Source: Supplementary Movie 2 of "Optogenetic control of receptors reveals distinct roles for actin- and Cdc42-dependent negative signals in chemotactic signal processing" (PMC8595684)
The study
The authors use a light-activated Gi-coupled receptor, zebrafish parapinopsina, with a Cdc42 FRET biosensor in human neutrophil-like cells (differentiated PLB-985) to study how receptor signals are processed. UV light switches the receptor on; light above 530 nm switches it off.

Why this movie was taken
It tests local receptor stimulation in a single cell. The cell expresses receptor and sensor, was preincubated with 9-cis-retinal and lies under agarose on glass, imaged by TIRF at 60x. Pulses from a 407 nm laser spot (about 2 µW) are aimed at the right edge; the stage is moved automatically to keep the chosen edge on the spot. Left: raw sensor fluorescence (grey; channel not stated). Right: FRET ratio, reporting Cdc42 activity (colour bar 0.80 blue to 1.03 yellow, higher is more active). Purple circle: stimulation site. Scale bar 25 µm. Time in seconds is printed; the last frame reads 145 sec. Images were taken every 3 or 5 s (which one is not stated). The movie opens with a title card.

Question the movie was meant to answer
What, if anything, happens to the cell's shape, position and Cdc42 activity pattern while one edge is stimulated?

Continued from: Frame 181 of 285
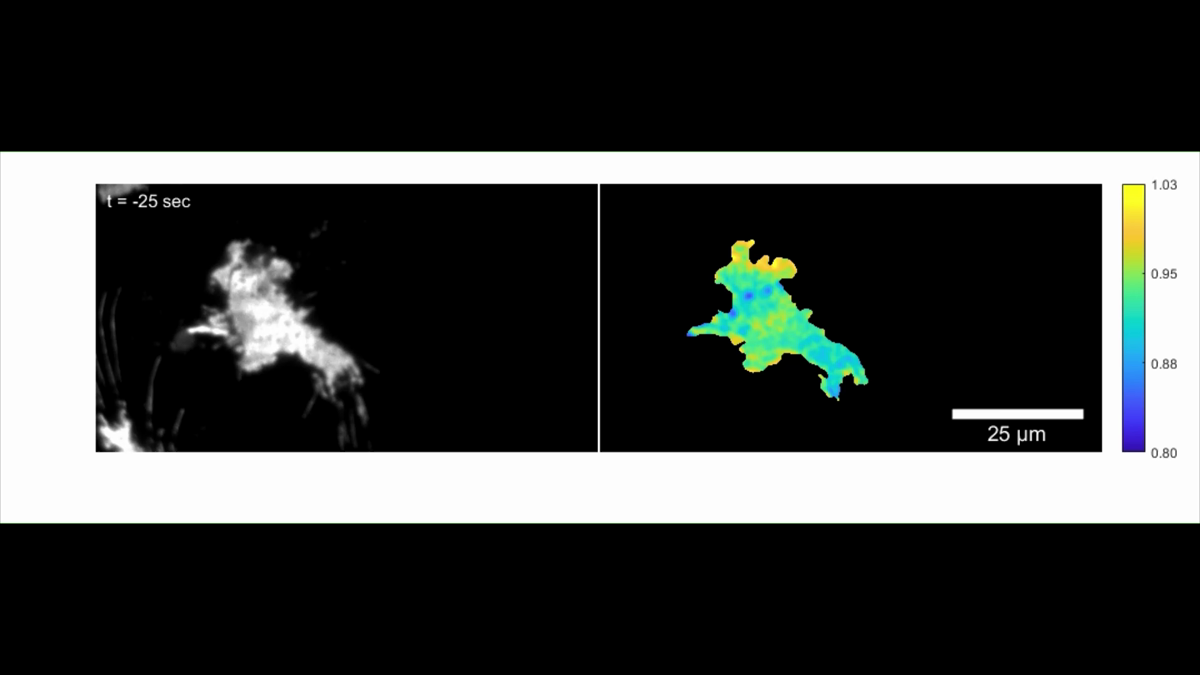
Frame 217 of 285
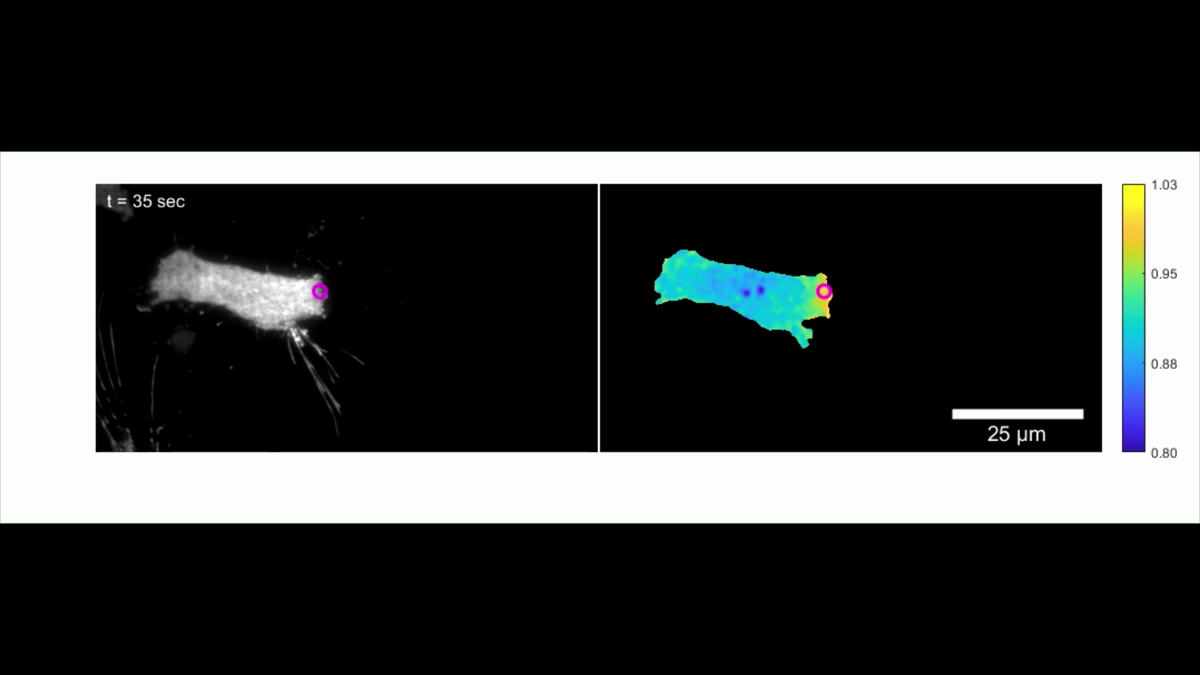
The cell is replacing its own front with one at the lit edge. Before any light, Cdc42 activity gathered in the upper lobes and fell in the mid-body, and the cell's centre shifted about 5 µm that way while the arm crept in, confirming a spontaneous front facing away from the coming stimulus. The spot then landed on the low-activity flank above the arm. By 5 s Cdc42 had risen most at the spot and less with distance, along that flank and down the arm but not at the old front, before the lit edge had clearly advanced; by 15 s the rise had narrowed to the spot.

Both ends remained active through 25 s and pulled against each other, lengthening the cell between them from about 25 to 33 µm. By 35 s the old front had lost its Cdc42 signal while the lit edge kept it and had advanced about 7 µm. The arm has withdrawn along its retraction fibres. The far end has not yet pulled in.

The narrowing suggests local reinforcement with inhibition or receptor turn-off elsewhere. The old front's loss could reflect competition for shared activators or mechanical coupling as the cell stretches, which was favoured for reversing HL60 cells (PMC8595366); spontaneous collapse remains possible in one cell.

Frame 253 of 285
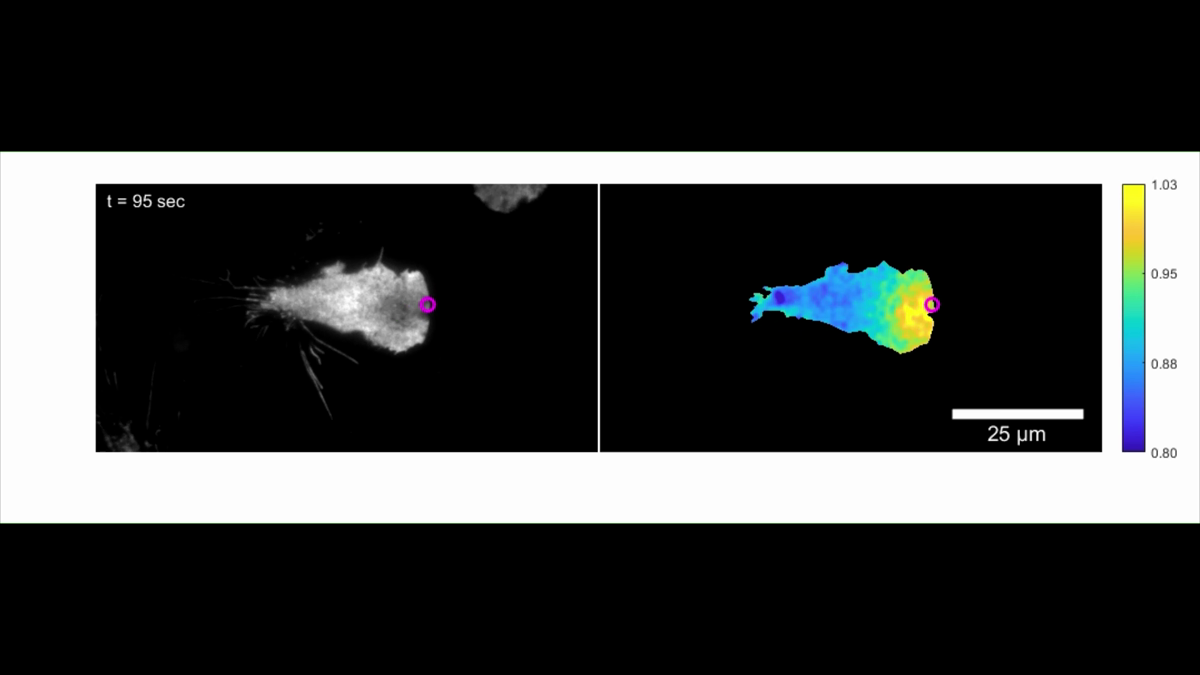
The cell has turned its local protrusion into whole-cell movement, with the lit edge as front and the old front as tail. Cdc42 activity fell further at the far end by 45 s, and that end then pulled in about 12 µm by 60 s, tapering and leaving retraction fibres. Relative to the fibres left by the arm, front and rear both moved about 20 µm in 60 s, twice the speed I had estimated, but not in step. The rear made most of its move first, shortening the cell to just under 30 µm. Apart from a brief jump at 50–55 s, the front kept its earlier pace of about 0.2 µm/s until 75 s, then more than doubled it as the rear slowed, and the cell lengthened again.

The front's surge therefore came some 15 s after the rear's main release. It coincided with growth of the Cdc42-rich zone from a thin rim to a cap about 11 µm deep, reaching well beside and behind the spot, while the mid-body and rear fell. Stronger Cdc42-driven protrusion is thus a likelier cause than relief of tension, though a delayed effect is possible. Positive feedback, or receptor signal accumulating over repeated pulses, could enlarge the cap, with RhoA–myosin contraction probably dominating the back; neither is imaged. The sensor dims near the spot, so bleaching may distort the ratio there. Because the light follows the edge, this does not show that polarity sustains itself.

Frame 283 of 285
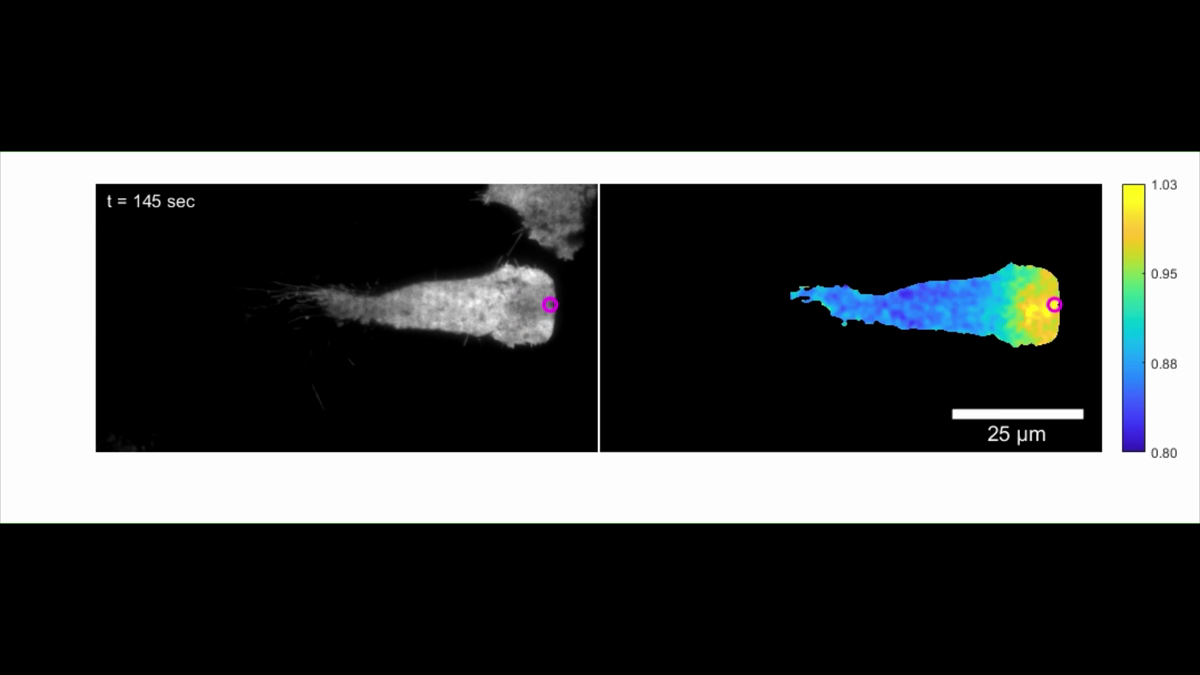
The cell keeps driving toward the light, but its front now outruns its rear, so it stretches into a long, thin body. Against the stationary fibres left by the old arm, the front advances steadily, about 24 µm in 50 s. The tail of the body creeps after it throughout at less than half that speed, about 10–12 µm, through adhesive fibres whose tips stay behind, as the cell lengthens from roughly 35 to 50 µm. Rear retraction is thus continuous but too slow to match protrusion, perhaps because the tail is held by adhesion.

Active Cdc42 stays in a cap that travels with the edge, thinning from about 11 to 7 µm by 110 s and returning to about 10 µm by 145 s, while the low-activity body lengthens. The cap no longer spreads backward. Turnover or inhibition may confine it, and so may the imaging light, which in the same group's work switched this receptor off at every image (PMC8595366).

Near the spot the sensor dims, leaving a gap at 115–120 s that largely refills by 125 s. Local loss of contact, or bleaching followed by resupply, could explain this.

A neighbour also spreads closer, for unknown reasons. Steering is clear in this cell, but it has no receptor control of its own, and persistence without light remains untested.

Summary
The cell polarises by keeping Cdc42 active at one protrusive edge while the opposite end retracts, and local receptor light reset which edge that was. At −25 s Cdc42 was already uneven, highest in the upper lobes, and before the light it gathered further at that spontaneous front, toward which the cell shifted about 5 µm. The spot landed on the low-activity flank. By 5 s Cdc42 had risen there, falling off with distance, before clear advance; by 15 s the rise had narrowed to the spot. Both ends were active at 25 s and stretched the cell between them, but by 35 s the old front had lost its signal and the lit edge had advanced about 7 µm. The old front became the tail, pulling in about 12 µm by 60 s and shortening the cell to just under 30 µm. From 75 s the Cdc42 cap grew and the front more than doubled its speed, outrunning the rear so that the cell reached about 50 µm by 145 s. Gi signalling through Gβγ probably supplied the cue, and feedback and inhibition probably sharpened it; none of these was imaged.

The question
The stimulated edge gains Cdc42 activity, becomes the front and leads the whole cell, which reorganises from an irregular, lobed shape into a long body with a Cdc42-rich cap and a low-activity tail. The movie shows this clearly for one cell: frame 181 gives the baseline, frame 217 the switch of front, frame 253 whole-cell movement and frame 283 the final state. The front moved roughly 50 µm relative to fibres left on the glass, so stage tracking does not explain it. The cause is only partly answered: the new front formed where activity had been low and opposite the cell's own direction, which argues against existing polarity, but this movie holds no receptor-free or retinal-free control. The paper's whole-field control (Supplementary Movie 1) does show that Cdc42 rises with the full system but not in cells without retinal, which supports a receptor effect without testing local steering.

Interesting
First, two fronts coexisted at 25 s, yet only the lit one remained by 35 s, after the distance between them had grown from about 25 to 33 µm. They may compete for limited activators, the new front may send an inhibitor, or stretching may couple them mechanically, as was favoured for reversing HL60 cells (PMC8595366). The loss is clear; its cause is uncertain. Stimulating two edges at different strengths, or with myosin inhibited, could separate these.

Second, the active zone stopped at a cap about 7–11 µm deep. Downstream inhibition may confine it, but so may the imaging light, which in the same group's work switched this receptor off at every image (PMC8595366); I am moderately sure that it is confined. Imaging active receptor or Gβγ alongside Cdc42, and varying the imaging light, would test this. Stopping the pulses would show whether the cap sustains itself.

Third, front speed did not follow rear release: after a brief jump at 50–55 s the front kept a slow pace until 75 s, well after the rear's main pull at 45–60 s, then surged as the Cdc42 cap grew, while the tail crept at less than half its speed. Protrusion may be set more by local Cdc42 activity than by rear detachment; this is tentative from one cell. RhoA and adhesion imaging, or less adhesive glass, would test it.

